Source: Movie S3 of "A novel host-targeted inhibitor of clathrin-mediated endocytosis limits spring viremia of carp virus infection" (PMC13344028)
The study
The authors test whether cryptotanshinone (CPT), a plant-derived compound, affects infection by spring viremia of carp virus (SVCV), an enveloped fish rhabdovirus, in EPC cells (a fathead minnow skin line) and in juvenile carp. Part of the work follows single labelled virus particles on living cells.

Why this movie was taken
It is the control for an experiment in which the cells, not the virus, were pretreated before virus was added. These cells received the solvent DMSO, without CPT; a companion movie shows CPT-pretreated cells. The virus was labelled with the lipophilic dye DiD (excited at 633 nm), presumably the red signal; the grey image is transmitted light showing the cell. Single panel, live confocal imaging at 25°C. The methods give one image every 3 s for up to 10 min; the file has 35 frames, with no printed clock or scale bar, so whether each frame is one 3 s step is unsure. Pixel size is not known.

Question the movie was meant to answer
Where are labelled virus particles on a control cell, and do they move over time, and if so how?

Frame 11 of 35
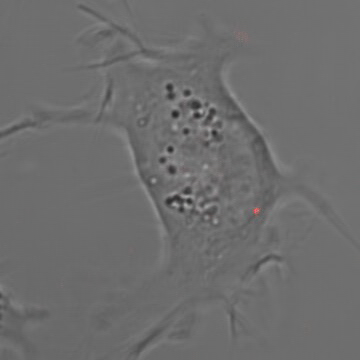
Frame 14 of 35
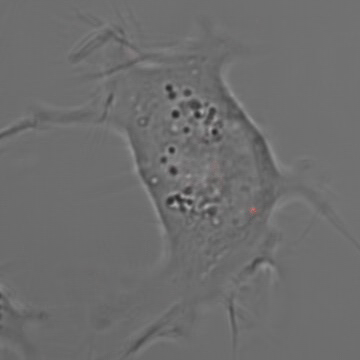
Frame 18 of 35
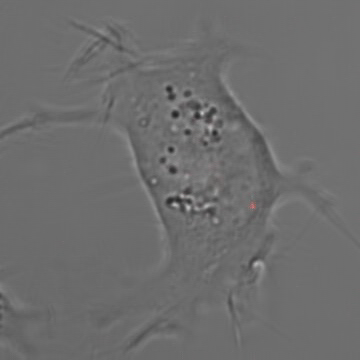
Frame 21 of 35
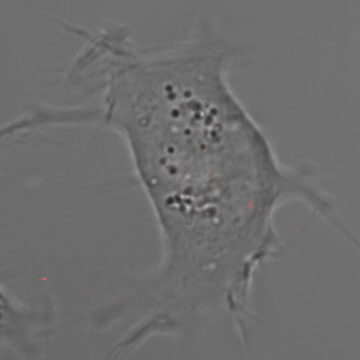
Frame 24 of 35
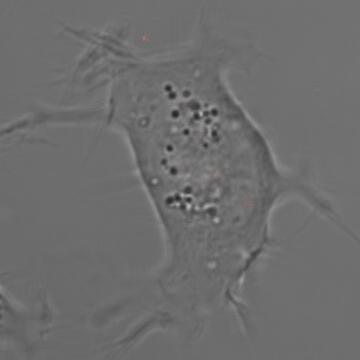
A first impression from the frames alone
Particle brightness follows its inward and outward position, as expected for a virion riding a sloped upper membrane. Seen: outside the focal dip at frames 8-9, the spot dims as it creeps inward (about frames 12-16 and 20-24), regains signal when it moves outward toward the process base (25-28), then fades as it slips back inward (29-35). The cell's droplets keep nearly the same contrast in these later episodes. Established: an adherent cell thickens from margin toward nucleus, and a confocal section loses signal from objects leaving its plane. Inference: one cause, sliding up and down a sloped dorsal surface, could explain both the wandering and the reversible fading, without fusion or bleaching. This would favour a virion still on the surface. The match is imperfect: the spot tightens at frames 17 and 19 with little inward or outward movement, and after the hop it is farther from the nearest edge than at the start. A vesicle moving in depth could also do this.

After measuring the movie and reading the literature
Virus spot fades as it crosses the nucleus
In one control cell, one labelled fish-virus spot dims and blurs as it moves over the nucleus and partly brightens when it moves back to the nuclear edge, most simply because it leaves the focal plane; whether it is outside or inside the cell was not tested.

This rests on one particle in one cell, and no available test can say whether it was inside or outside the cell: there is no z-stack, marker or surface wash.

Within that limit the observation is confirmed. I tracked the spot through all 35 frames. After the focal dip at frames 8-9, its signal falls from about 3,600-4,000 to 1,046 at frame 24, returns to 2,236 at frame 26, and fades to 668 at frame 35. It widens as it fades and tightens when it returns. Artificially dimming a bright spot does not reproduce the widening.

Averaged transmitted images show an oval nucleus beside the concave margin. The spot starts just outside its outline, moves over it, returns to it while brightening, and moves over it again. Signal follows distance to this outline (detrended r 0.86) and plain left-right position equally well (0.89), and the cell margin less well (0.69). Both later episodes agree separately (p 0.04 and 0.02), though not when an alternative signal measure is used. I drew the outline after seeing the track.

Reversible blur with dimming most simply means leaving the focal plane. Bleaching alone would neither blur the spot nor restore it. Focus drift explains frames 8-9, but similarity to that defocused frame, which does detect the dip, stays flat afterwards. My sharpness measure missed the dip, so I give it no weight. Several results count against a complete account: a remaining time trend, moderate and unstable prediction between episodes, the tightening at frames 17-19, and an unexplained loss between frames 7 and 10. I put depth as the main cause at 70%.

It does not generalise. Of four moving persistent particles, two dim inward (this one and the upper one in Movie S4), and only this one also widens and recovers clearly. Both moving particles in Movie S1 sharpen inward without losing signal. That may reflect where the plane lay, but it is untested.

The surface reading (about 40%) and a vesicle above or below the nucleus (about 30%) predict the same pattern.

The paper uses this particle in Fig 4F as inward movement. The stills show its dimming and appear to stop before the rebrightening; the passages read do not discuss either. That two-dimensional tracking loses height is known, nearest in PMC3746204. What remains is a modest caution: this single track, by itself, does not demonstrate entry.

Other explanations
1. Bleaching or dye loss alone (about 8%): predicts steady loss at constant width. Against: return from 1,046 to 2,236 and the widening. In other movies, unclipped S1 spots lose little or gain (1,952 to 1,784 and 1,186 to 1,509, first to last five frames); S4 lower spot does not lose signal (2,754 to 3,476) but is slightly clipped; the S2 spot is double and the tracker sometimes jumps between parts. For: time trend, and diffuse cell red falls roughly 30% in this movie. A minor share is likely.
2. Stage focus drift alone (about 10%): explains frames 8-9 and perhaps the lasting drop afterwards. Against it later: flat similarity to frame 9. My Laplacian sharpness measure is not usable evidence: it missed the visible dip at frame 9.
3. Vesicle moving in depth (about 30%, a form of the depth explanation): the 14 px hop could be transport, but also surface motion.
4. Membrane fusion with dye spreading (about 4%): should not reverse.
5. Chance match of slow traces (about 8%): overall random-walk p about 0.0003, separate episodes p 0.04 and 0.02 with aperture signal, not significant with the other signal measure.

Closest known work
Nearest opened paper: PMC3746204 (passages): states that 2D tracking only follows particles in a thin focal plane and tracks labelled influenza virus in 3D in live cells. Same principle, but height is measured there; here it is inferred from one 2D track.
PMC13344028 (source, opened): same particle, dimming visible in Fig 4F, not analysed.
PMC2592694 (passages): DiD-labelled dengue virus moves on the surface, then runs to the perinuclear region; only particles roughly in the focal plane were analysed. Has clathrin and Rab markers, absent here.
PMC7443568 (passages): above the nucleus is the top of the cell in HT29 cells, and surface shape biases diffusion measurements. No virus.
PMC12747361 (passages): confocal tracking of HIV Gag on the dorsal membrane; assembly, not entry.
PMC3183067 (opening only): curved membranes bias 2D tracking.
What is left as new: only that this published control track shows a reversible, position-linked blur and fade. No new principle.

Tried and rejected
- Claim that the nuclear outline is clearly the best coordinate: dropped; detrended x is as good (0.89 against 0.86).
- Nearest cell margin: weaker (0.69).
- Laplacian sharpness as focus control: rejected, because it misses the visible dip at frame 9; replaced by similarity to frame 9.
- Generalising to other particles: failed; S1 gives 0 of 2 and S4 lacks widening.
- Widening as a low-signal fitting artefact: rejected by the scaling test.
- Jittering the hand-drawn outline by 3 px leaves correlation with log signal at 0.57-0.96; not a blind outline.
- S4 upper particle is effectively lost after frame 20; S1 file name mistyped once.

